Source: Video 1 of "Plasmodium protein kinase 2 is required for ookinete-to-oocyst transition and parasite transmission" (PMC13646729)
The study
The authors study protein kinase 2 (PK2) in the rodent malaria parasite Plasmodium berghei, comparing a control line (WT GFP) with a line in which the pk2 gene is placed under another promoter (pk2ptd). They focus on mosquito stages, including the ookinete, the elongated invasive cell that forms after fertilisation.

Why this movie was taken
It is the representative control (WT GFP) recording for the ookinete motility assay; a companion video shows pk2ptd. Ookinetes from 24 h cultures were mixed 1:1 with Matrigel, sealed under a coverslip, left to set for 30 min and imaged with a 63x objective. It is a single greyscale panel in differential interference contrast (DIC); no fluorescence is shown. The printed clock runs from 00:00 to 09:55 min over 120 frames, so about 5 s per frame. No scale bar is visible in the frames checked. Neither end of the cell is labelled, and the other objects at the frame edges are not identified.

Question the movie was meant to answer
What, if anything, does a control ookinete do in Matrigel over about 10 min, in position, orientation and shape?

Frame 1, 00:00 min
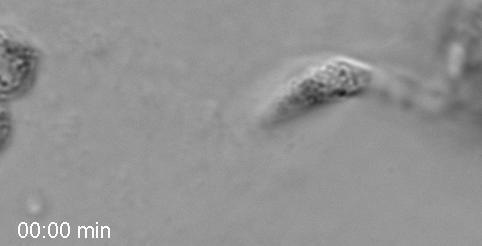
This is a *Plasmodium berghei* ookinete, the motile cell that develops from the zygote and, in the mosquito, must cross the midgut wall before becoming an oocyst. From other work, its polarised pellicle combines a plasma membrane, an inner membrane complex and subpellicular microtubules that hold the elongated shape. Micronemes release adhesins such as CTRP at the apical end, and actin and myosin A, anchored beneath the plasma membrane, push those adhesins rearward, driving the cell forward. cGMP and calcium signalling, through PKG and CDPK3, regulate this gliding.

Matrigel supplies a three-dimensional substrate to grip, so the assay asks whether this control cell can turn its motor into travel, turning or bending, as a reference for parasites with altered *pk2* expression.

The ookinete already has the curved, elongated form of a differentiated cell, with one tapered end and a broader one. Its granular cytoplasm probably includes organelles and haemozoin pigment inherited from the female gamete, though DIC cannot identify them. The tapered end is blurred while the broad end is sharper, so the cell probably lies tilted in the gel. The broad end adjoins faint, unidentified material, and neither end can be called apical yet. One frame cannot show whether the motor is engaged.

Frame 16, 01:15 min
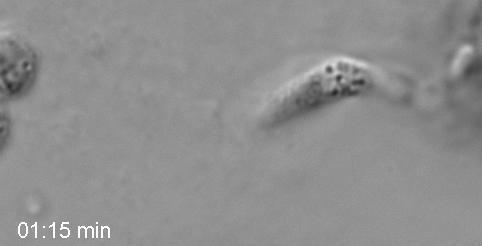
The ookinete is not gliding during this first 75 seconds. Both ends stay in place and the curve of the body is unchanged, so any motor activity is not producing net travel. In other *P. berghei* Matrigel assays, ookinetes typically advance several micrometres per minute, so steady gliding should have shown as a large fraction of a body length. The motor may be idle, or its adhesins may not be gripping the gel productively. The fixed curve fits a shape held by the pellicle and its microtubules.

The cell's interior does change. Fine granularity gives way to discrete dark granules in the broader half, probably haemozoin-containing vesicles. They may be shifting in the cytoplasm, or the cell may be rolling slightly about its long axis, as ookinetes do when they corkscrew; a small focus change could contribute. The granules in the unidentified rounded cell nearby also rearrange, so internal movement alone is not evidence of gliding. The leading end remains unknown.

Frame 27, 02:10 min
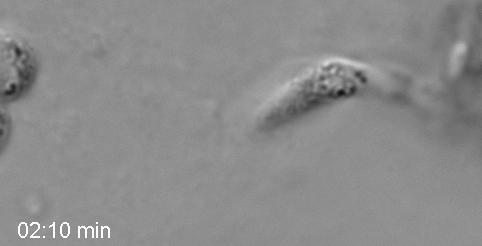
The ookinete still makes no clear glide, but it may be starting to creep. Its tapered end moves outward by about 3% of the in-focus body length over these 55 seconds, and the blurred material adjoining the broad end shifts the same way by a similar amount, while the rounded neighbour stays put. If that material belongs to the cell, both ends are moving together, which would suit a very slow advance with the tapered end leading. Settling or a slight tilt remains possible, so the apical end cannot be named yet. The bend is essentially unchanged, as expected if the pellicle and its microtubules hold the shape.

The cytoplasm is not still. Granules in the broader half reshuffle within 5–10 seconds with no consistent direction, yet stay largely in that region. This weakens the earlier suggestion of rolling, since a corkscrewing cell should carry them across its width and swing its curved body. Random jostling of vesicles, probably pigment-containing, fits better, with some granules passing through focus. The rounded cell's granules churn just as quickly inside a fixed outline, so this mobility says nothing about the surface gliding motor.

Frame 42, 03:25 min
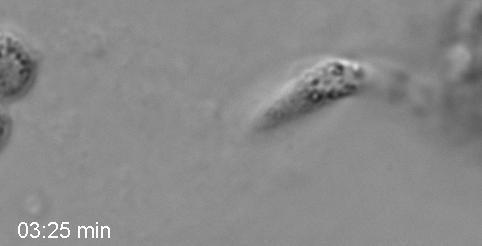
The ookinete is still not gliding at a normal pace more than three minutes into the recording, but its slow creep continues. The tapered tip reaches another 3% or so of the in-focus body length farther out, and the blurred extension behind the broad end draws in by a similar distance. The rounded neighbour stays put, so this is not stage drift. Because both ends shift together and the curve is nearly unchanged, a weak pull along the cell's own axis now looks somewhat more likely than flexing alone, with the tapered end leading. The movement is too small to name the apical end with confidence.

Inside, the granules keep reshuffling. From about 02:50 more of them lie along the concave side toward mid-body, so they are less confined to the broad end than before. With no steady stream visible, this fits vesicles jostling through the cytoplasm, though a small roll could contribute. Such a slow creep could reflect low PKG–calcium signalling or poor adhesin grip; DIC cannot distinguish these.

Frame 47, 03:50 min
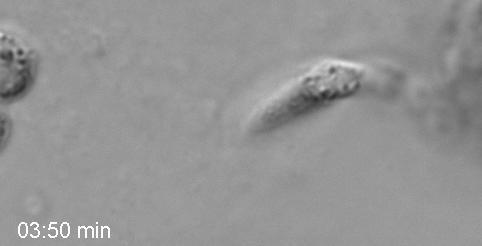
The ookinete keeps creeping tapered end first, still far short of a normal glide. The tip gains roughly 3–4% of the in-focus body length in 25 s, mostly in the second half, and the blurred extension behind the broad end draws in by a similar distance, while the rounded neighbour does not shift. Matched movement of front and back fits slow advance better than tilting or flexing, although the tapered end cannot yet be called apical with certainty.

The faint material beyond the broad end continues the upper edge and curve of the body and moves with it, so it is probably part of this ookinete bent out of focus. If so, the apparent broad end is only where the cell leaves the focal plane, and the near-stillness of that edge does not rule out movement.

The granules keep reshuffling and remain mostly in the broad half, leaving the tapered half smoother. This suggests organelles keep them out, without showing motor activity.

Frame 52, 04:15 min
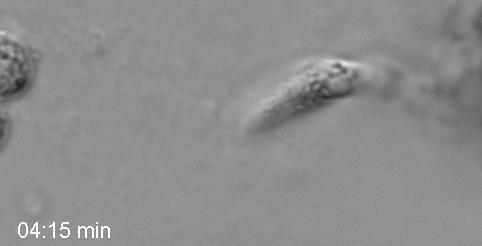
The ookinete's creep slows but does not reverse. The tapered tip advances only about 2% of the in-focus body length, and the blurred extension behind the broad half shifts by a similar amount in the same direction. The shift is small in this interval alone, but both ends have been displaced the same way since about 01:15, which suits a very slow advance with the tapered end leading better than tilting. The body's curve holds, so the pellicle shows no obvious new flexing.

The cytoplasm changes more. Granules reshuffle every 5 s, and by 04:15 they pack mid-body and texture reaches well into the tapered half, leaving a smoother rounded patch at the broad end. That patch could be an organelle pushing granules aside, or simply a gap between them. My suggestion that organelles exclude granules from the tapered half is therefore weakened.

The blurred extension stays attached to the body while more distant material changes, which further supports its being part of this ookinete.

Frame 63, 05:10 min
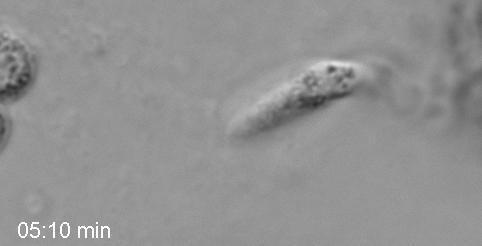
The ookinete now passes from creep to a real glide, tapered end first. Its tip advances about 10% of the in-focus body length, slowly until about 04:50 and then most of the way in the last 20 s, while the rounded neighbour stays put. The blurred extension behind the broad half draws in over the same late phase and by a similar distance, as a trailing end would.

The sharp broad edge barely moves, so it is best read as where the cell bends out of focus, not as its true rear. The body probably slides along its own curved track, with hidden cell length feeding into the focal plane. Levelling of a tilted cell could make the tip look farther advanced, but it would not by itself carry the rear forward.

The tapered end is therefore probably apical, and adhesins there have gained enough grip for myosin A to pull the cell forward. The granules keep jostling as before, so their mobility does not mark this onset.

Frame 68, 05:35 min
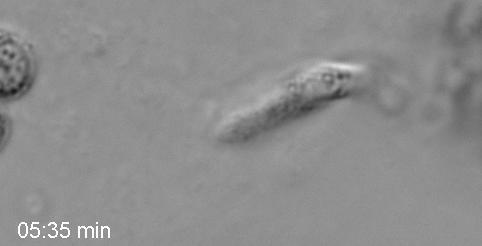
The ookinete keeps gliding, tapered end first, at least as fast as in the preceding 20 s. Its tip advances about another 10% of the in-focus body length, fairly steadily through the interval, while the rounded neighbour stays put. The bend shifts little as the tip moves on, which suits a cell sliding along its own curved path, probably with adhesins holding the gel while myosin A drives the body past them.

The rear strengthens this reading. The blurred extension continues to draw in, and a faint ring just behind it follows by a similar distance, while a more distant ring moves little. The nearer ring could be part of the hidden rear or material dragged by the cell. The tip also sharpens, so some levelling into focus probably adds to the apparent advance.

Large granules stay near the bend instead of travelling with the tip, probably because they move loosely inside the sliding pellicle. Fine texture now reaches the tapered end, perhaps only because it is better focused.

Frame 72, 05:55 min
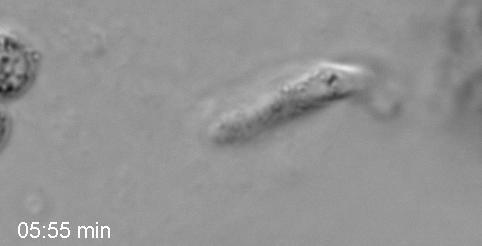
The ookinete keeps gliding with its tapered end first, but it is slowing. Its tip gains only about 5% of the visible body length in 20 s, much of it in the first 5–10 s, while the rounded neighbour does not move with it. The motor or its grip on the gel is probably working intermittently.

The rear is now clearer. The faint ring behind the bend sharpens into a rounded, hook-like arc that joins the body's lower edge and creeps forward by roughly the same small distance as the tip, while the more distant ring fades. The arc is therefore probably the ookinete's own rear, curled down behind the bend and coming into focus, which makes dragged material less likely. A hidden rear following the tip supports sliding along a curved track, although the sharpening also indicates some levelling or rolling.

The large granules near the bend regroup into a tight cluster without travelling with the tip, consistent with loose movement inside the pellicle.

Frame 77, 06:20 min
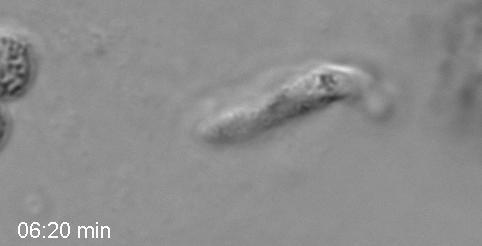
The ookinete keeps gliding, tapered end first, slackening until about 06:05 and then picking up slightly before slowing again. Its tip gains roughly 5–6% of the in-focus body length, most of it after 06:05. The curled rear follows by a similar distance, drawing closer to the bend, which shifts much less. Front and rear pick up together, so the small surge belongs to the whole cell and suits motor force or adhesin grip that varies within a continuing glide. The tip blurs slightly as it advances, so levelling into focus explains this step poorly, which strengthens the case for real gliding.

The body also changes shape. From about 06:05 a shallow dip forms along its convex side between the front third and mid-body, and the front takes a flatter heading. The pellicle is therefore flexing as the cell turns, perhaps with some corkscrew rolling; squeezing through a tight spot in the gel is another possibility.

Dark texture lies mainly behind this dip, leaving the front smoother, while the granule cluster near the bend loosens.

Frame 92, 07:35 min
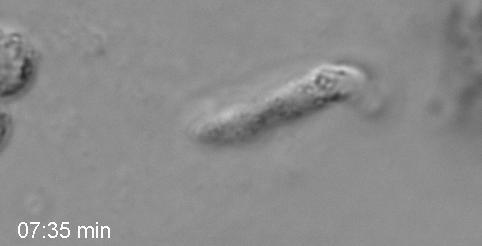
The ookinete's glide runs down to a stall, still tapered end first. Its tip gains about 4–5% of the in-focus body length in 75 s, most of it before 07:05 and almost none after about 07:20. The curled rear fades but edges closer to the bend by the same distance, so the two ends still move as one body. The motor may be producing little force, adhesins may be slipping or failing to release, or the gel may be resisting the cell; DIC cannot separate these.

The dip on the convex side becomes shallower, and at 07:20 the front and mid-body look nearly straight, but a trace of it remains at 07:35. It keeps nearly the same place in the gel while the tip moves ahead of it, which mildly favours a tight spot over a bend carried along by the cell. Relaxation of a turn or slight rolling would also fit.

Near the bend, the granule cluster resolves into ring-like bodies that separate around 07:00 and regroup, probably vesicles passing through focus. They stay in this region. Other dark granules do reach the front third, at about 06:30 and 07:05, so not all are held back.

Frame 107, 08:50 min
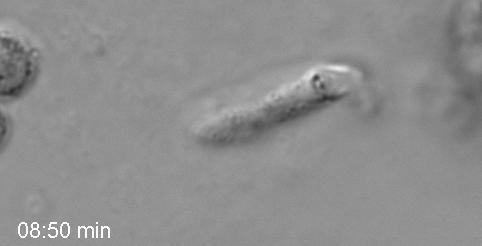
The ookinete's front has stopped gliding while its rear still creeps up behind it. Over 75 seconds the tapered tip makes no measurable advance, yet from about 08:00 the curled rear and the edge of the bend draw forward by roughly 3–4% of the in-focus body length, and the rounded neighbour does not move with them. The cell is therefore probably bunching up slightly or curling more tightly. This makes it less likely that a snagged rear is holding it back, and fits a front that is blocked by the gel or has lost its grip; a small change in tilt could also contribute.

The body still flexes slightly. The shallow dip on the convex side between the front third and mid-body is clearer again from about 07:50, at the same place in the gel as before, while the crest of the bend looks flatter and more angular. Some motor force or strain may persist without travel, though slight rolling could look the same.

The ring-like vesicles near the bend condense into a tight, dark group but remain in that region, while a dark granule lingers close to the dip. The rounded neighbour's granules also keep churning, so cytoplasmic mobility continues independently of gliding.

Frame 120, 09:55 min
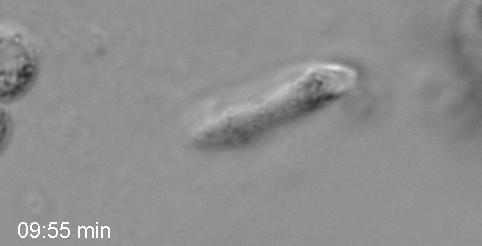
The ookinete ends the recording with one small forward step. Its tapered tip, still at 09:00, gains about 4% of the in-focus body length seen at the start between roughly 09:05 and 09:45, and the curled rear and the edge of the bend shift the same way by a similar or slightly smaller distance. Front and rear move together while the rounded neighbour stays put, so a weak tug by the motor is likely. The curled rear also fades and the bend looks more rounded, so the rear is drawing in while leaving focus.

The dip on the convex side remains, and the front third bulges on the opposite side, giving the cell a waist. The dip has held nearly the same place in the gel since it formed, while the tip moved on ahead. That fits the cell squeezing past a tight spot, though flexing or rolling cannot be excluded. The vesicle group near the bend loosens by 09:20, and dark granules again appear in the front third around 09:10.

Overall, this control cell idled, crept, made one main glide (fastest from about 05:00 to 05:40, fading by 06:20), then stalled and took a last small step, travelling well under one body length. One cell cannot define normal speed.

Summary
A *P. berghei* ookinete moves by gliding. From other work, apical adhesins grip the surroundings while myosin A, anchored under the plasma membrane, drives them rearward, and a microtubule-braced pellicle maintains the cell's shape. Here the control cell was still until about 01:15, then crept very slowly, its tapered tip moving out as its blurred rear drew in. From about 04:50 it glided, tapered end first, fastest between about 05:00 and 05:40 and fading by 06:20. The bend shifted little while the hidden rear followed the tip by a similar distance, as expected if the body slid along its own curved track. The tip stalled from about 07:20 to 09:00, although the rear kept edging forward after 08:00, and both ends then made one small step. A dip formed on the convex side at about 06:05, became shallower near 07:20 and remained as a waist at 09:55. Vesicles jostled throughout, whether or not the cell advanced. Motor activity, adhesin grip and signalling were not visible, so the cause of starting and stopping remains unknown.

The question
The movie answers much of it. Position: the tip advances by a little over half of the initially in-focus length (00:00 versus 09:55), about two thirds of this between 04:50 and 06:20, while the rounded neighbour stays nearly still. The in-focus body lengthens by nearly half, but the rear travels about as far as the tip, so most of this gain is cell sliding into the focal plane, with some levelling possible. Measured against the whole cell, including its blurred rear, the travel is only about a third of its span. Orientation: the front's heading flattens modestly, without a full turn or clear corkscrew, although wild-type ookinetes in Matrigel typically follow left-handed helices at several micrometres per minute (PMC4286792, PMC3402405). Shape: the simple arch gains a waist and keeps its rear bend. True speed cannot be given without a scale. One cell cannot define normal behaviour: the single *pk2ptd* cell in the companion movie turns repeatedly and travels about two of its own lengths, so these two recordings alone cannot rank the lines.

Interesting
1. The cell crept, glided, stalled and stepped. Motility may be gated by calcium signalling or by adhesin release, or the gel may resist it. The change of pace is fairly certain, its cause unknown. Image a calcium reporter during gliding in many cells, with PKG inhibition as a test.

2. A waist appeared as the glide was fading and kept nearly the same place in the gel while the front moved on. This favours a constriction where the cell squeezes through the gel, as moving ookinetes are known to undergo (PMC3402405, PMC7471008); local pellicle flexing or a rolling view remains possible. Confidence is moderate. Three-dimensional imaging with a membrane dye and gel-embedded beads would show whether the waist stays fixed to the gel and whether the gel deforms.

3. The largest granules stayed near the bend while the front advanced, although some dark granules reached the front third from about 06:30. The cytoplasm may slip relative to the sliding pellicle, or an internal structure may hold vesicles back. Confidence is low, because granules enter and leave focus. Track pigment by polarised light alongside labelled nucleus and pellicle.

